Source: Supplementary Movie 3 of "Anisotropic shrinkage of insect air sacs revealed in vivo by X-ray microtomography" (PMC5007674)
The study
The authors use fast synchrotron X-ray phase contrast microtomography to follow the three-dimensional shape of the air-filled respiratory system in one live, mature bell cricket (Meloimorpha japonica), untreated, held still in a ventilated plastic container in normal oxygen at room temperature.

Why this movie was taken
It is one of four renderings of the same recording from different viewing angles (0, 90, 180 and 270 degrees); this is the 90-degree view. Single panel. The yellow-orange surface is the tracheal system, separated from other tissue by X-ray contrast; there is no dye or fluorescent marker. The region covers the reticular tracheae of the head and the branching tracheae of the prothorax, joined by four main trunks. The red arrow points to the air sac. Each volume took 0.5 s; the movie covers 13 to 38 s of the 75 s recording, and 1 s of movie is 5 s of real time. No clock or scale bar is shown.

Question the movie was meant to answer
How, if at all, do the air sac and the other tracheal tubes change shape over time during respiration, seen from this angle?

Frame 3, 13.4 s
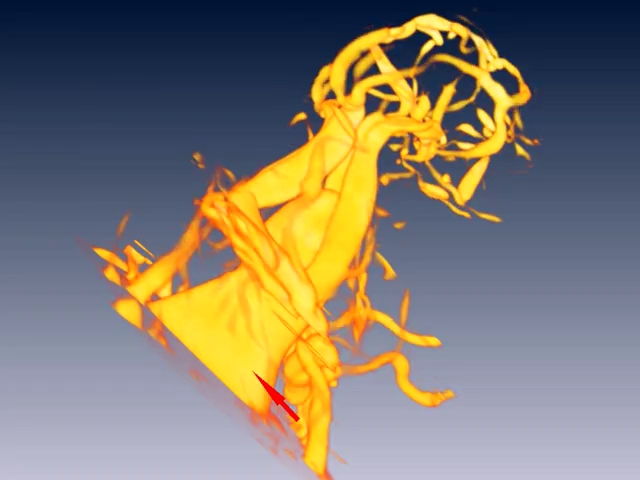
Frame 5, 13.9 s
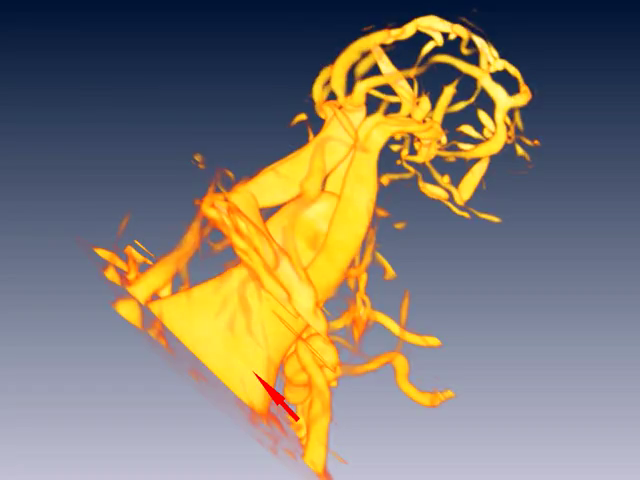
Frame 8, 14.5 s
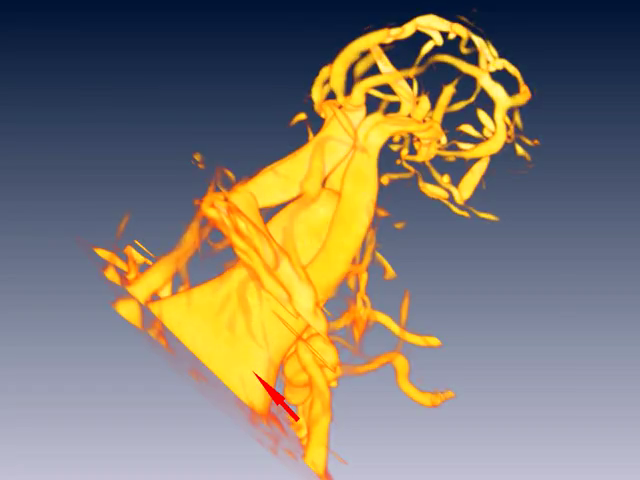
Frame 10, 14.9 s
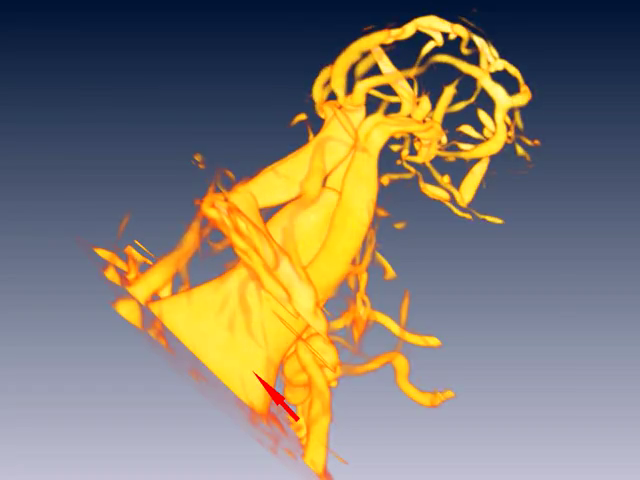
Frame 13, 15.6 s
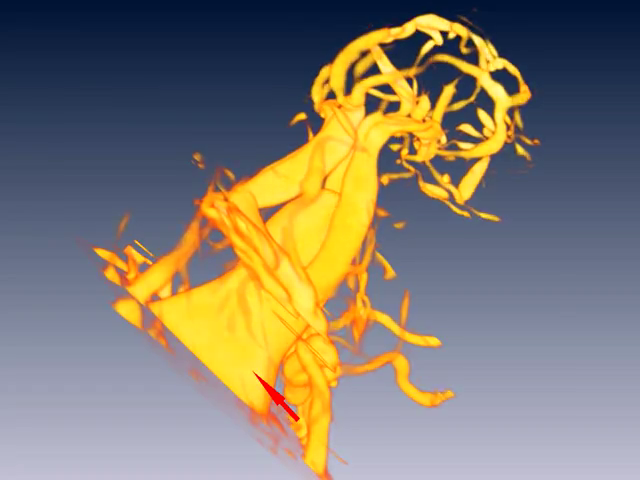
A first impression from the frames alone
The rear lobe bows outward each time the front lobe is dented. The rear edge moves outward while the front hollows at about 13.9, 25.2-25.6 and 36.1-36.7 s, so the two ends change in opposite directions in all three pulses. Uniform haemolymph pressure would squeeze both. Inference: air is pushed within the sac, so the pulse may mix gas internally more than exchange it with the outside. Tissue displacement that deforms the rear wall without any airflow is an alternative.

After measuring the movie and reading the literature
Cricket air sac's rear outline widens at squeezes
In one live cricket, the outline of the rear of the neck air sac widened slightly at all seven brief squeezes of its front, but whether air was pushed backwards or the rear wall was simply displaced has not been tested.

The test that would decide this, a volume trace of the rearmost slices against the air lost in front, cannot be run from these movies. What can be tested is whether front and rear outlines move oppositely, and they do.

A cricket's prothoracic air sac shows two rhythms: a waist that fills and empties about every 8.5 s, and a front that is briefly squeezed at longer intervals. In Movie 3 the front wall departs from rest at three times, and at 3 of 3 the caudal dorsal edge moves out 0.8-1.7 px (off-pulse SD 0.21) while the cut face stays still. The larger movement further forward on the same edge also occurs between pulses, at 21-24 and 30-33 s, so part of what the first reader saw belongs to the slow cycle.

Movie 6 shows the isolated sac for 75 s. Front area falls 2-5 % and rear area rises 1.4-2.1 % at 7 of 7 pulses; 21 of the 22 highest rear values lie within 1 s of one. Correlation is -0.60, beyond any circular shift (-0.37). The rearmost rows, however, show none (-0.03), and the left rear edge moves in at 5 of 7 pulses.

Whether the rear gains air is unsettled. For it: at 3 s the slice 80-140 segment gains about 0.01 mm3, slice 110 area steps up at 5 of 7 pulses, and the authors' rate map shows faint caudal expansion at about 5 of 7. Against it: slice 110 falls at 14 and 47 s and is near its minimum at 25 s; the rear tends to move up to 0.5 s before the front; and one wall sector of slice 110 is pushed out while another is pushed in, as displaced tissue would do. I rate transfer and displacement equally, about 40 % each.

The reader's stronger idea, more internal mixing than exchange, is not supported: total volume drops at 5 of 7 pulses, partly with the slow cycle. Only at 36 and 61 s does it merely slow or stall. Flow and spiracles were not recorded. Uniform pressure as sole cause fits poorly with opposite outlines, but that is inference.

The paper, read with all four figures and its supplement, reports regional asynchrony and plots the data, but does not state the rear widening. Nearest elsewhere, PMC6465363 shows opposing pressures between beetle body regions and notes proposed internal mixing. What is left as new is 7 of 7 opposite outlines within one sac, in one animal and one recording.

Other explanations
1. Rear wall displaced or reshaped by neighbouring tissue, without volume gain, about 40 %, not separable from the best explanation here. For: at slice 110 one sector (141-162 degrees) is pushed out at 7 of 7 pulses, strongly at most of them, while another (20-100 degrees) moves in 2.5-5 px, mostly starting 0.5-1 s earlier; a small trachea beside that slice shifts up to about 3.7 px; in Movie 6 the right rear edge moves out 1.6-3.3 px while the left moves in at 5 of 7; the rear tends to lead. Against: net widening of the outline at 7 of 7, and faint caudal area gain in the rate map. Ventral wall not measurable (hidden or saturated).
2. Rear actively widened by its own muscles, or a travelling squeeze, about 15 %. For: rear early by up to 0.5 s; trachea 1 dips at the pulse times. Muscles are not resolved.
3. Reconstruction, rendering or whole-body motion artefact, about 5 %. For: 0.5 s scans can blur fast motion; alternate-scan flicker; front-slice neighbours shift up to about 2.5 px at pulses. Against: still cut face, same sign at 7 of 7.
4. Chance overlap with the 8.5 s cycle: rejected for the rear lobe, true for much of the anterior dorsal edge.

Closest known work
Nearest: PMC5007674 (opened), the source. Same: front pulses, separate waist cycle, regional anisotropy. Left as new: the rear outline widening at 7 of 7 front pulses.
PMC6465363 (opened, passages): beetle hemocoel; 32.9 % of abdominal pressure pulses coincide with small or negative thoracic changes, so pressure need not be uniform; it notes that closed-spiracle pumping has been proposed to mix tracheal gas. So both ideas exist; it differs in measuring pressure between body regions, not parts of one sac.
PMC11418177 (opened, passages): hawkmoth flight muscles expand metathoracic sacs; cites Wasserthal on heartbeat reversal, not opened by me.
PMC3061581 (opened, passages): Manduca pupal sacs compress and inflate while hemolymph takes the vacated space; no opposition within one sac in the passages read.
PMC2672055, PMC9631955: listing only. Subscription literature not searched.

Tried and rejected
Whole dorsal edge as measure of the rear lobe: rejected, its anterior part carries the slow cycle. Mean brightness of the front lobe as dent signal: sign varies with shading, replaced by RMS. Waist band rows 240-300 as rear lobe: dominated by the slow cycle; no clear pulse signal (|z| 1.2-2.2, mixed sign). Ventral edge, and other edge in Movie 5: saturated or overlapped, so their zero movement is uninformative. Rows 380-410 of Movie 6: no correlation, -0.03. Volume of slices 0-80: cannot be obtained from renderings or three slices; not run. Volume sampling in the slice movies repeats some states, so times there are good to about 0.5 s.

